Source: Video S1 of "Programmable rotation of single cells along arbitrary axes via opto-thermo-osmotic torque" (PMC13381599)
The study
The authors use a patterned 660 nm laser to heat a glass surface covered with gold nano-islands and coated with bovine serum albumin. Local heating is meant to drive fluid flow along this surface. They test how the flow and the light act on nearby synthetic particles and single cells.

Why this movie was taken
It is the test with a spherical synthetic particle, which has no long or short axis; no living cell is filmed. The particle is PDMS (silicone), about 25 µm across in the matching figure, in water with 5% polyethylene glycol, which gently holds particles near the surface. The chamber is 120 µm high. Air bubbles embedded in the PDMS serve as visual markers of the particle's orientation. The view is a single transmitted-light panel through a 60× objective. The red dot marks the position of the single Gaussian laser spot. No clock or scale bar is seen in the first and last frames; the real frame interval is not stated.

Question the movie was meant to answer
How do the particle and its internal bubbles behave under the laser, and does this depend on where the spot lies relative to the particle's centre?

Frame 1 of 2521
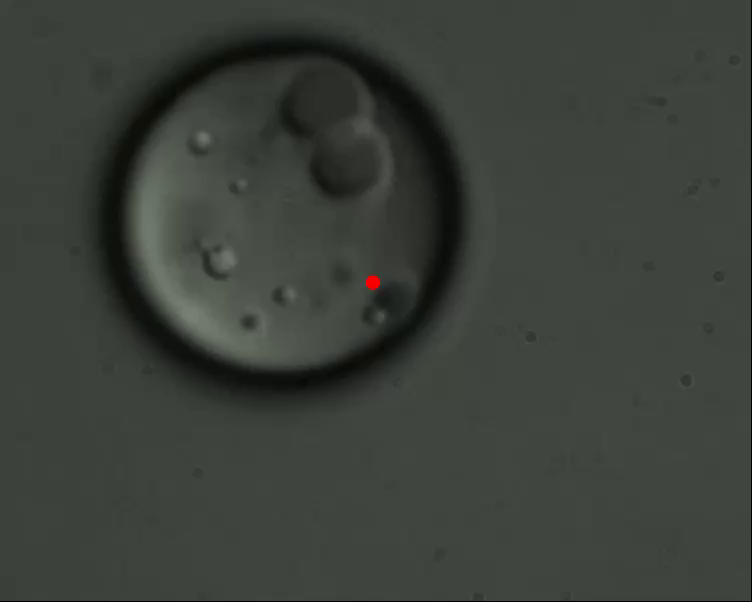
The system is a passive silicone sphere resting near a heatable wall, with no living cell, so any movement must come from the fluid, the light or gravity. Where the 660 nm laser strikes the gold nano-islands, they absorb it and warm the albumin-coated glass locally. The resulting temperature gradient along the wall should drive a thin layer of liquid (thermo-osmosis). On a heated gold film in water this flow runs inward to the hot spot [PMC8813924], but its sign depends on the surface and it can run outward on other solids [PMC10189788], so the direction on albumin cannot be assumed. Polyethylene glycol holds the sphere close to the wall, probably by depletion attraction, where this flow can shear its underside.

A smooth sphere hides its own rotation, so the embedded air bubbles report it: bubbles crossing the sphere or changing focus would mean rolling, while bubbles circling its centre would mean in-plane spin. A centred spot should load the sphere symmetrically, whereas an offset spot could give a net torque.

The spot now lies under the sphere about two-thirds of a radius from its centre, an asymmetric starting condition. Two large bubbles sit together near the rim, roughly a quarter-turn or more from the spot, and smaller ones are scattered elsewhere, giving a distinctive reference pattern. This uneven air probably adds a buoyant torque. One frame cannot show whether heating or rotation has begun.

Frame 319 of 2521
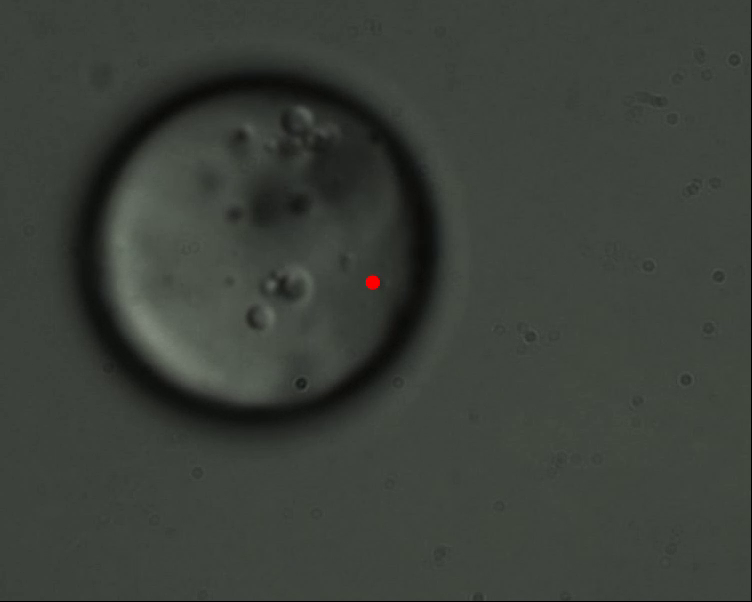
The sphere is rolling out of plane about an axis roughly parallel to the wall and perpendicular to the line joining its centre to the spot. Small bubbles emerge near the rim opposite the laser and cross toward the spot side, while the smaller of the two large bubbles blurs and shifts the opposite way. Such opposing motion at different depths indicates rolling rather than in-plane spin. The other large bubble blurs but stays near the same rim, as expected close to the axis. The paths of single bubbles amount to a turn of roughly 130–140°, well over a third of a revolution.

The crisp bubbles must occupy one half of the sphere, but this view does not say which. If it is the lower half, the underside is being dragged toward the heat, as inward thermo-osmotic flow acting unequally across the sphere would do; if it is the upper half, the wall flow would have to run the other way. The centre drifts only about a quarter radius, mostly sideways to the spot, far less than rolling without slip would give, so the sphere largely turns in place. Buoyancy may contribute, but a steady roll aligned with the spot favours laser-driven torque; a moved spot would test this.

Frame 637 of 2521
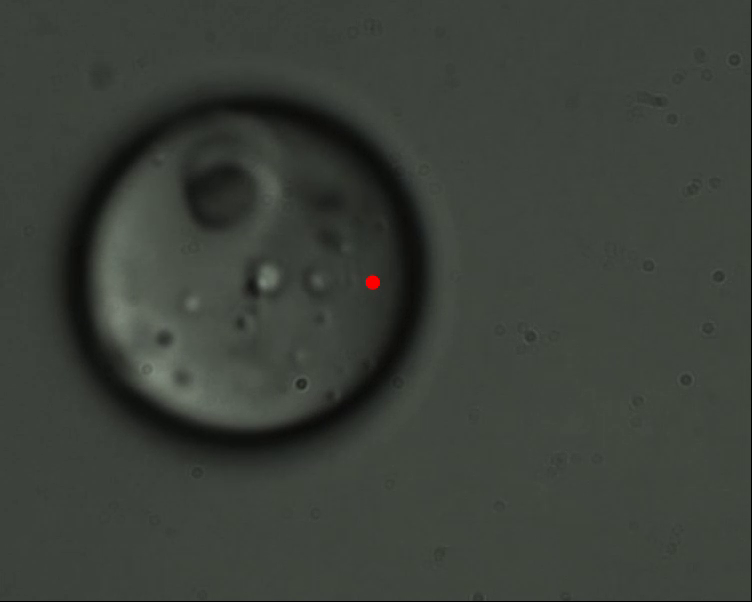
The sphere keeps rolling in the same sense, with its focused face moving toward the heated spot, so the drive is sustained rather than a brief settling. The bubble cluster that was near its centre crosses to the spot side and blurs away, while a new cluster emerges at the opposite rim and reaches the centre. The turn is roughly 125–140°, more than a third of a revolution, at about the same pace as before.

A large bubble, first blurred and moving away from the laser, slows on the far side, sharpens and edges back. The roll has thus carried air from the unfocused half of the sphere round to the focused half. If the focused half is the lower one, this ran against the air's buoyancy; if it is the upper one, buoyancy could have helped, so buoyancy is not yet excluded.

The centre drifts only about 0.15 radius, mostly sideways, so its separation from the spot hardly changes while the spot's bearing swings by about 10°. The roll direction turns gradually the same way, an early hint that the spot sets the axis. The sphere slips as it turns, perhaps because opposing flow forces nearly balance while their torques do not. The spot has not moved, so its role remains only weakly tested.

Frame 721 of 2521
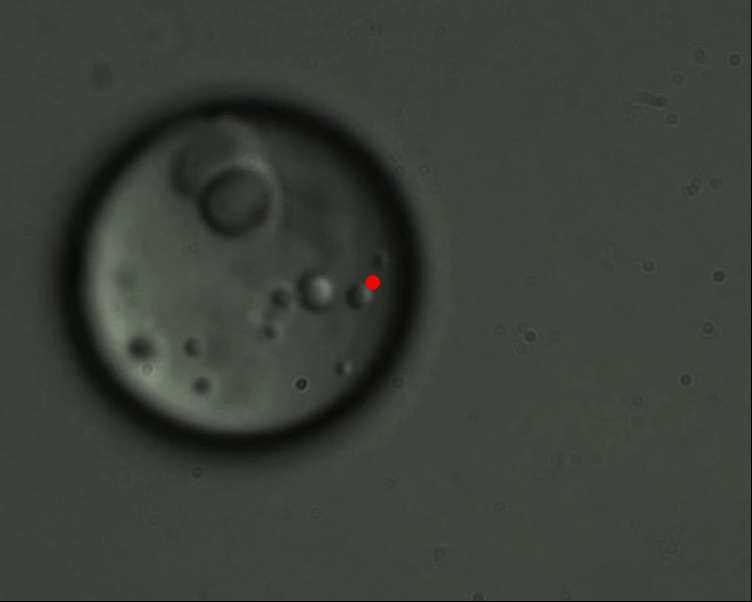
The sphere keeps rolling the same way at first, then slows in stages and almost stops, so the net torque on it has dropped close to zero. During roughly the first half of the interval, the focused bubbles travel about a quarter radius toward the spot side while a large, blurred bubble slides the opposite way. Their speed relative to the centre then falls to about half, then a third, and is close to nothing at the end. Meanwhile the sphere as a whole shifts only slightly (about 0.04 radius) away from the spot.

At this size viscosity swamps inertia, so rotation follows torque almost instantly and the sphere cannot coast. The fade therefore reports a torque that itself declined over some tens of frames. The laser may have been weakened or switched off, which the unchanged marker cannot exclude. Growing contact with the wall, or wall-flow torque coming into balance with buoyancy from the uneven air, could also do this. No clear back-roll follows, so there is no sign of a strong unopposed buoyant torque. The drive I called sustained is evidently interruptible.

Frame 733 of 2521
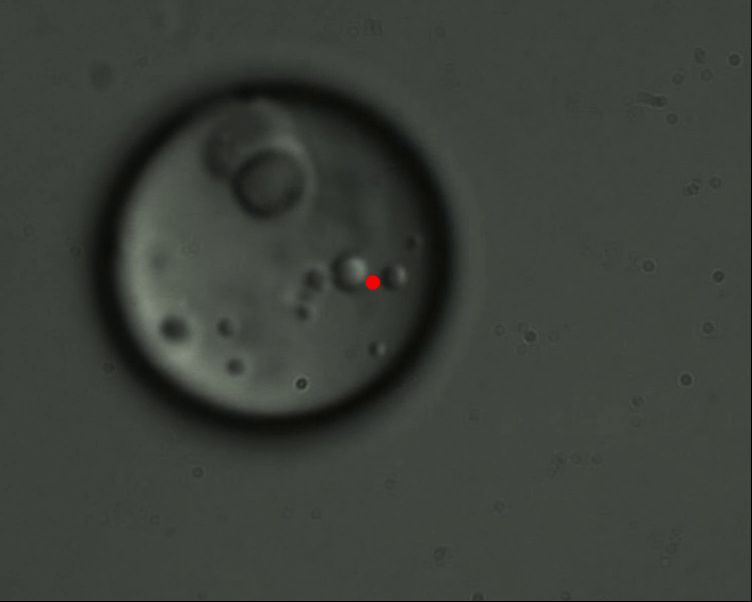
The sphere is carried sideways as a rigid body without rolling, most simply because the operator repositioned it relative to the fixed laser. Every bubble shifts by the same amount and direction, about 0.2 radius, with no change in focus, in a brief jump that begins slowly and has ended before the interval closes. Wall flow or near-wall shear fast enough to do this should also turn the sphere, and the earlier drift was far slower.

The preceding fade of the roll then fits the laser being off or blocked before a stage move, though neither is shown. The spot's offset shrinks from nearly 0.8 to about 0.6 radius, a modest step toward testing position.

The background specks stay put. If the stage moved, they lie in the optical path rather than on the glass, so their sharpness cannot say which height is in focus, and which face of the sphere the crisp bubbles belong to stays open. Whether the underside is dragged toward the heat or away from it therefore remains undecided.

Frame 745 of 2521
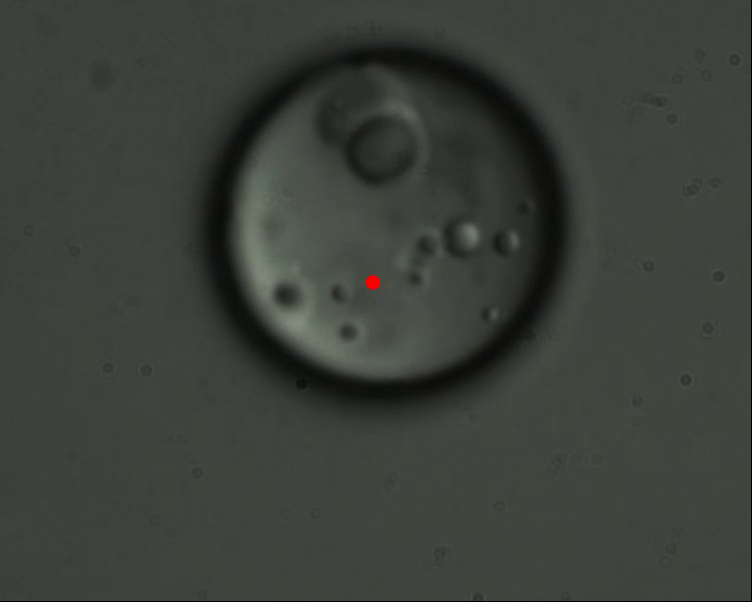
The sphere is still being carried as a rigid body, with no sign of the roll restarting. All the focused and blurred bubbles move together by about 0.7 radius and keep their spacing and focus, so neither rolling nor in-plane spin contributes.

Attraction to the heat explains this poorly: the centre overshoots the spot along one direction and retreats from it along the other. Movement is fastest at first, and one component ends before the other, as expected from two stage axes adjusted separately. The background specks again stay fixed while the sphere passes, so they are probably in the optical path. Operator repositioning therefore remains the best reading, probably with the laser off or ineffective.

The spot now lies about 0.35 radius from the centre, down from 0.6, and its bearing has swung by roughly a quarter-turn. This sets up the missing test: if the offset dictates the torque, renewed rolling should be about an axis turned by a similar angle, perhaps at a different speed.

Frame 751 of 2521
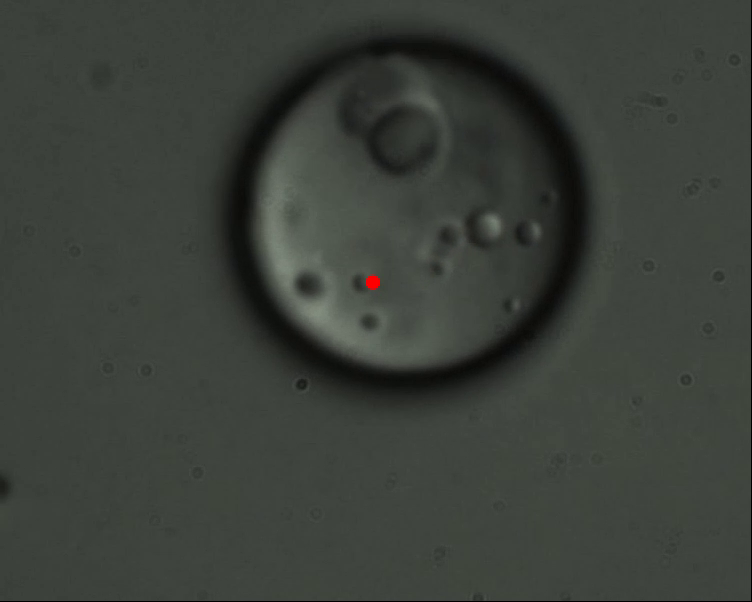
The sphere is still being repositioned as a rigid body and shows no roll or in-plane spin. All the bubbles, focused and blurred, shift together by about 0.14 radius with unchanged spacing and focus. Most of the move is over early in the interval, and the sphere has almost stopped by its end.

The centre moves away from the spot, so attraction toward the heat cannot explain it. A second dark object also enters at the edge of the field, nearly three radii from the sphere. Its timing and side of entry fit the whole sample moving together, though its earlier path is out of view. The background specks stay fixed, again suggesting that they lie in the optical path.

The spot is now about 0.45 radius off centre, with its bearing changed by roughly 15°, so the 0.35 offset I gave as the test geometry was only a passing stage. With no rotation visible, the laser is probably still off or ineffective, and the spot-position test has not begun.

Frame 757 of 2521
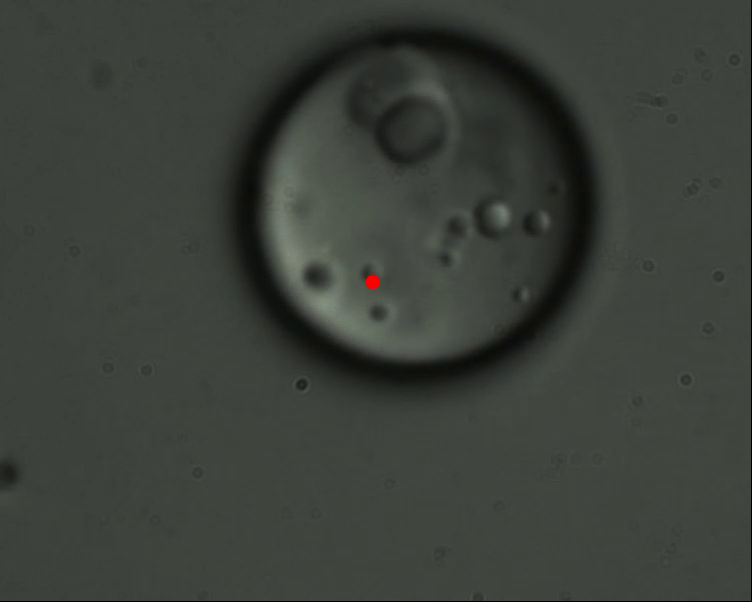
The sphere is shifted again as a rigid body and then comes to rest, with no roll or in-plane spin, so this still looks like a small stage adjustment rather than a response to heating. All the bubbles, sharp and blurred, move together by about 0.07 to 0.08 radius without changing focus. Essentially all of this is done by mid-interval, and the sphere then stays put.

The second dark object now gives the missing check: it moves by roughly the same amount and direction as the sphere, though the field edge cuts it off at first. The sphere thereby moves away from the spot while the object moves toward it, so neither attraction to the heat nor repulsion from it explains both. A uniform current could, but near the wall its shear should probably also roll the sphere.

The spot is now about 0.5 radius off centre on nearly the same bearing. With no rotation, the laser is probably still off or ineffective.

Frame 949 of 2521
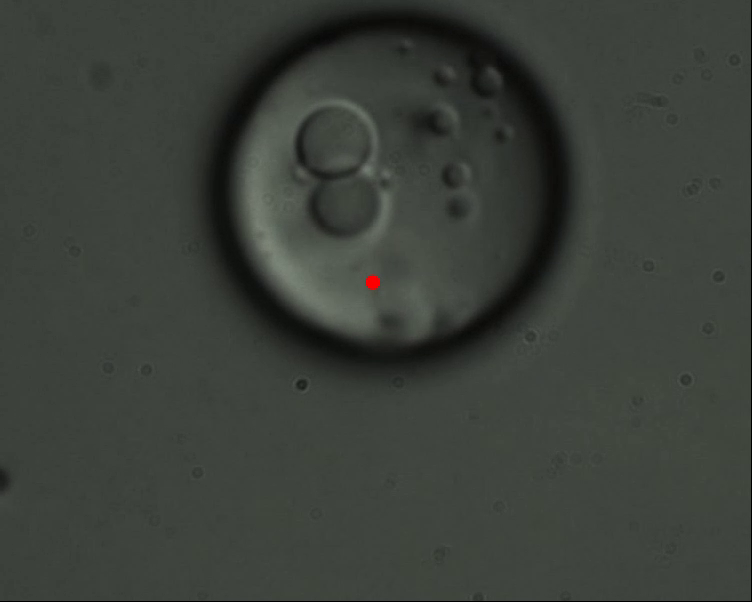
The sphere is rolling again, and its axis has followed the spot, so a laser-driven torque is now well supported. After creeping at first, its focused bubbles cross toward the spot's new bearing, roughly a quarter-turn from the earlier one. The paired large bubbles travel from near the far rim past the centre and sharpen, while a leading bubble nears the spot-side rim and blurs; new ones come into focus behind. Bubbles on both sides of the centre travel the same way, excluding in-plane spin, and a small bubble outpaces the large one it overlaps, as expected at a different depth.

Buoyancy alone should have acted during the pause and would not follow the spot. The restart suggests the laser is effective again, though switching is not shown.

The centre drifts only about 0.18 radius, mostly sideways, leaving the offset near 0.55. The second dark object wanders differently, so this is not simply a stage shift. The sphere again slips as it turns, but which face is focused, and thus the flow direction, remains unresolved.

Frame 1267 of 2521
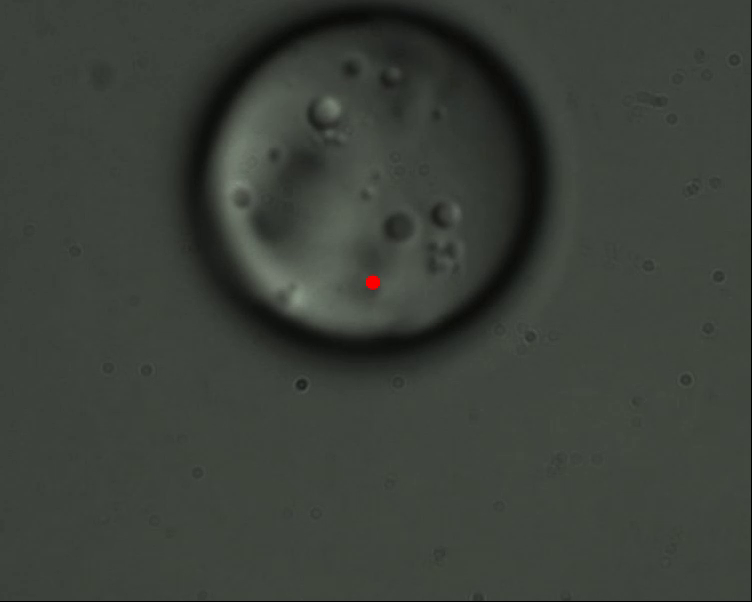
The sphere keeps rolling about the axis set by the new spot position, so the laser-driven torque is sustained here too. Focused bubbles on both sides of the centre travel toward the spot side at a fairly steady rate, with no halt, and new ones follow from the opposite rim. The large paired bubbles show this best: they approach the spot side, slow and blur as they round the turn, then slide back at another depth. In total the sphere turns by roughly 135–150°, well over a third of a revolution.

Earlier the large air passed from blurred to sharp around the far side; now it passes from sharp to blurred. If focus was unchanged, one passage must have carried air downward, whichever face is sharp, so buoyancy cannot be the main driver.

The centre drifts only about 0.14 radius, mostly sideways, leaving the offset near 0.6. The sphere still slips as it turns, probably because near-wall flow exerts a net torque while its forces, helped by polyethylene glycol confinement, largely balance. A centred spot remains untested.

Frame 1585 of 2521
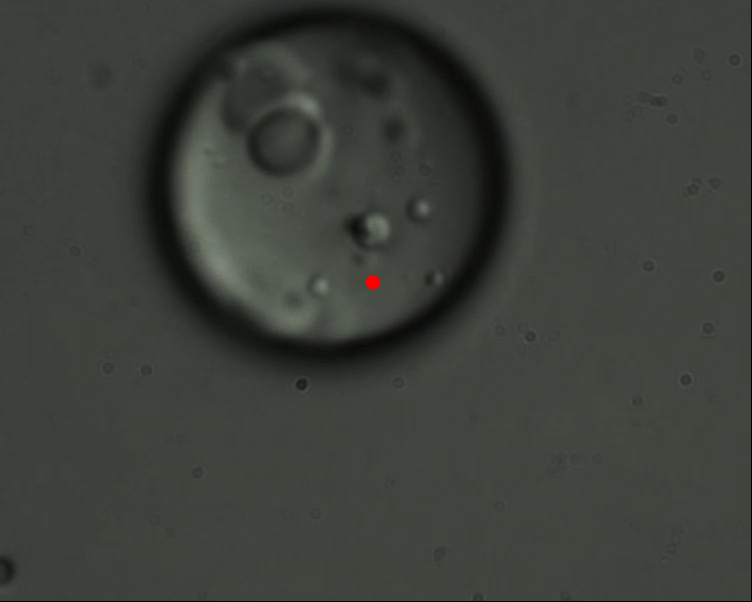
The sphere has now carried its large paired air bubbles close to a full turn since rolling resumed, so the roll is a continuous rotation and not a tilt toward a stable resting orientation. The blurred pair keeps moving away from the spot, then slows on the far side, where the leading large bubble sharpens and begins to edge back. Meanwhile, small focused bubbles cross toward the spot side and blur, with others following from the opposite rim, slowing briefly once or twice but not stopping for long.

Since the restart, the large air has gone from focused to blurred and back with the spot fixed. One of those passages must run against buoyancy, so gravity can modulate the roll but cannot sustain it. Heat-driven wall flow remains the probable source of torque, though its direction is still unresolved.

The centre barely moves at first, then drifts nearly a quarter radius sideways to the spot while the roll continues. The offset stays near 0.6, but the spot's bearing swings by roughly 20°, and the roll direction turns the same way. Rotation and translation are thus largely decoupled, as expected if the sphere slips on a thin liquid film.

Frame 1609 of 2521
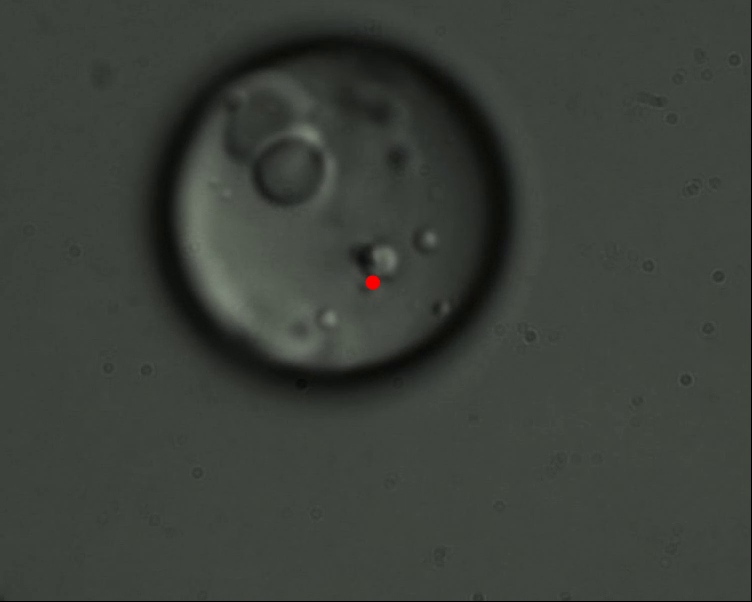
The roll fades and the sphere is then carried as a rigid body, so the system has probably entered another repositioning step rather than a new response to heat. Early on, the focused bubbles still creep toward the spot side by roughly 0.05 radius. Sharp and blurred bubbles then jump together with the rim, which moves about 0.15 radius overall, with almost no change in spacing or focus, and nearly stop.

The sphere moves mostly toward the spot, which alone might suggest attraction. The second dark object, however, shifts abruptly in the same direction to the field edge, taking it away from the spot, while the background specks stay fixed. A stage move fits both best. As before, the lost roll suggests a weakened or blocked laser, although switching is not shown.

The offset falls from about 0.6 to just under 0.5 radius on nearly the same bearing. The spot is closer to the centre but not centred, so the symmetry test has still not been made.

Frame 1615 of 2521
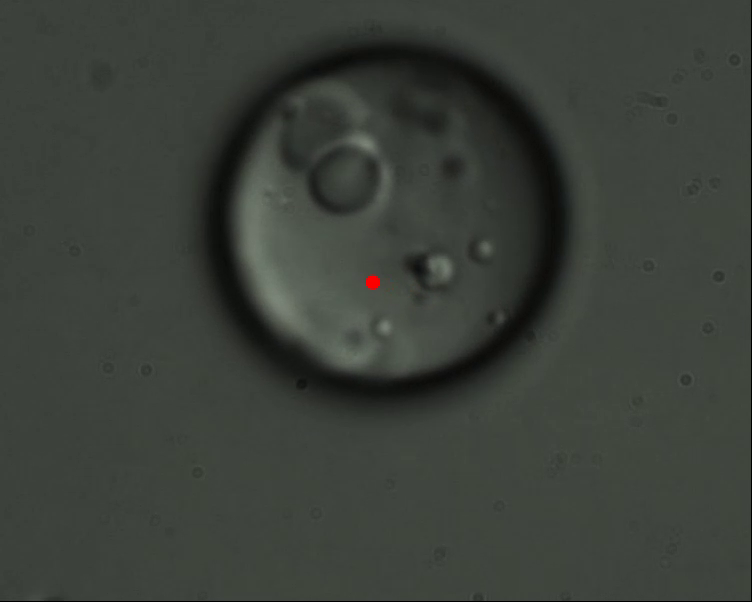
The sphere is carried further as a rigid body and does not roll, so the system is still most likely being repositioned with the laser ineffective. The large paired bubbles, the small sharp ones and the blurred ones at other depths all shift with the rim by about 0.32 radius, keeping their spacing and focus. Rolling without slip over that distance would have turned the sphere by nearly 20° and separated bubbles at different depths, which does not happen.

Attraction to the heat also fits poorly, because the centre moves largely sideways and passes its closest approach to the spot. The background specks stay fixed, and a sliver of the second dark object at the field edge seems to shift similarly, though too little is visible to be firm.

The offset falls from just under 0.5 to about 0.37 radius, and the spot's bearing swings by roughly 40°. If the offset sets the torque, rolling should resume about a correspondingly turned axis. The spot is still not centred.

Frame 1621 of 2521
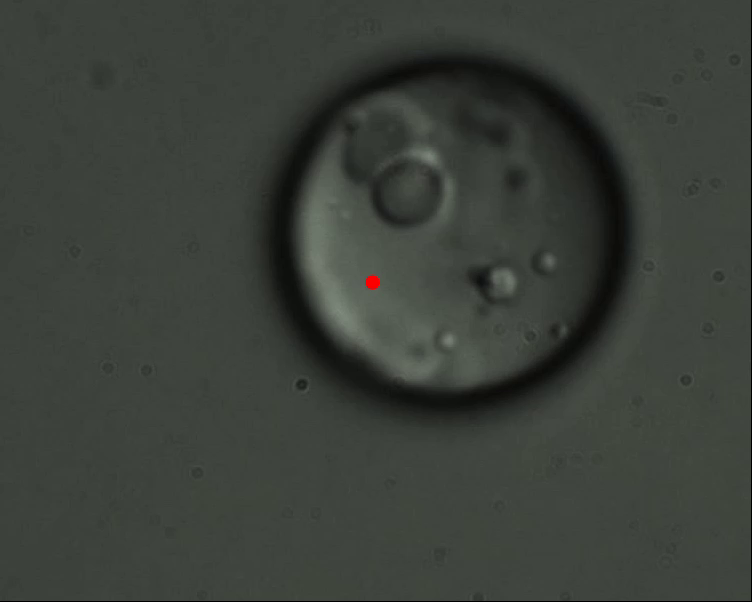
The sphere is carried on as a rigid body and then comes to rest, with no roll or in-plane spin, so repositioning with the laser off or ineffective remains the best reading. Its large paired bubbles, small sharp ones and blurred ones all shift together by about 0.36 radius without changing focus. Almost all of this is done by about two-thirds of the interval.

The sphere moves away from the spot, so attraction to the heat cannot be responsible. The sliver of the second dark object leaves the field, compatible with a shared stage move but weak evidence. Fixed specks stay sharp and undisplaced as the sphere moves over them, again suggesting that they lie in the optical path.

The 0.37-radius offset I described was therefore a passing stage: the spot now sits about 0.53 radius off centre, its bearing changed by another 40° or so. If this holds, renewed rolling should follow the new bearing, about an axis probably nearly a quarter-turn from the last one. The spot is still not centred.

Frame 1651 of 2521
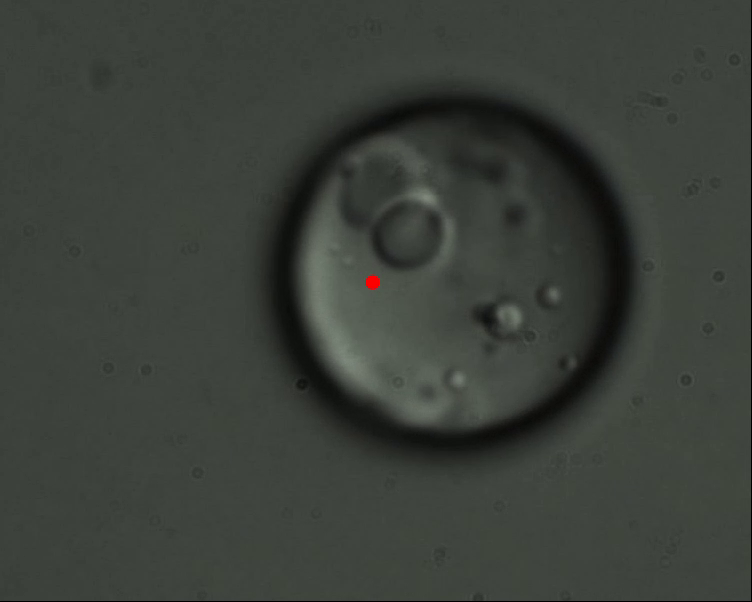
The sphere is still mainly being repositioned, with no sustained roll yet toward the spot. It jumps about 0.15 radius away from the spot, pauses, shifts roughly 0.2 radius sideways, then returns toward the spot. These separate moves look like successive stage adjustments. Heat attraction would not first carry the sphere away, although it could contribute to the return; the second object is out of view, so it cannot check this.

A small, gradual in-plane turn is new. Relative to the centre, bubbles on opposite sides shift in opposite directions, amounting to roughly 3–5° anticlockwise, and the turn continues through the pause. It therefore does not simply follow the translation. Uneven drag or wall contact might cause it, or a weak torque from an asymmetric flow; a rolling torque alone would not.

The rest noted at 1621 was only a pause, and its 0.53-radius offset another passing stage. The offset peaks near 0.7 and ends near 0.46, with the bearing about 25° different. The spot remains off centre.

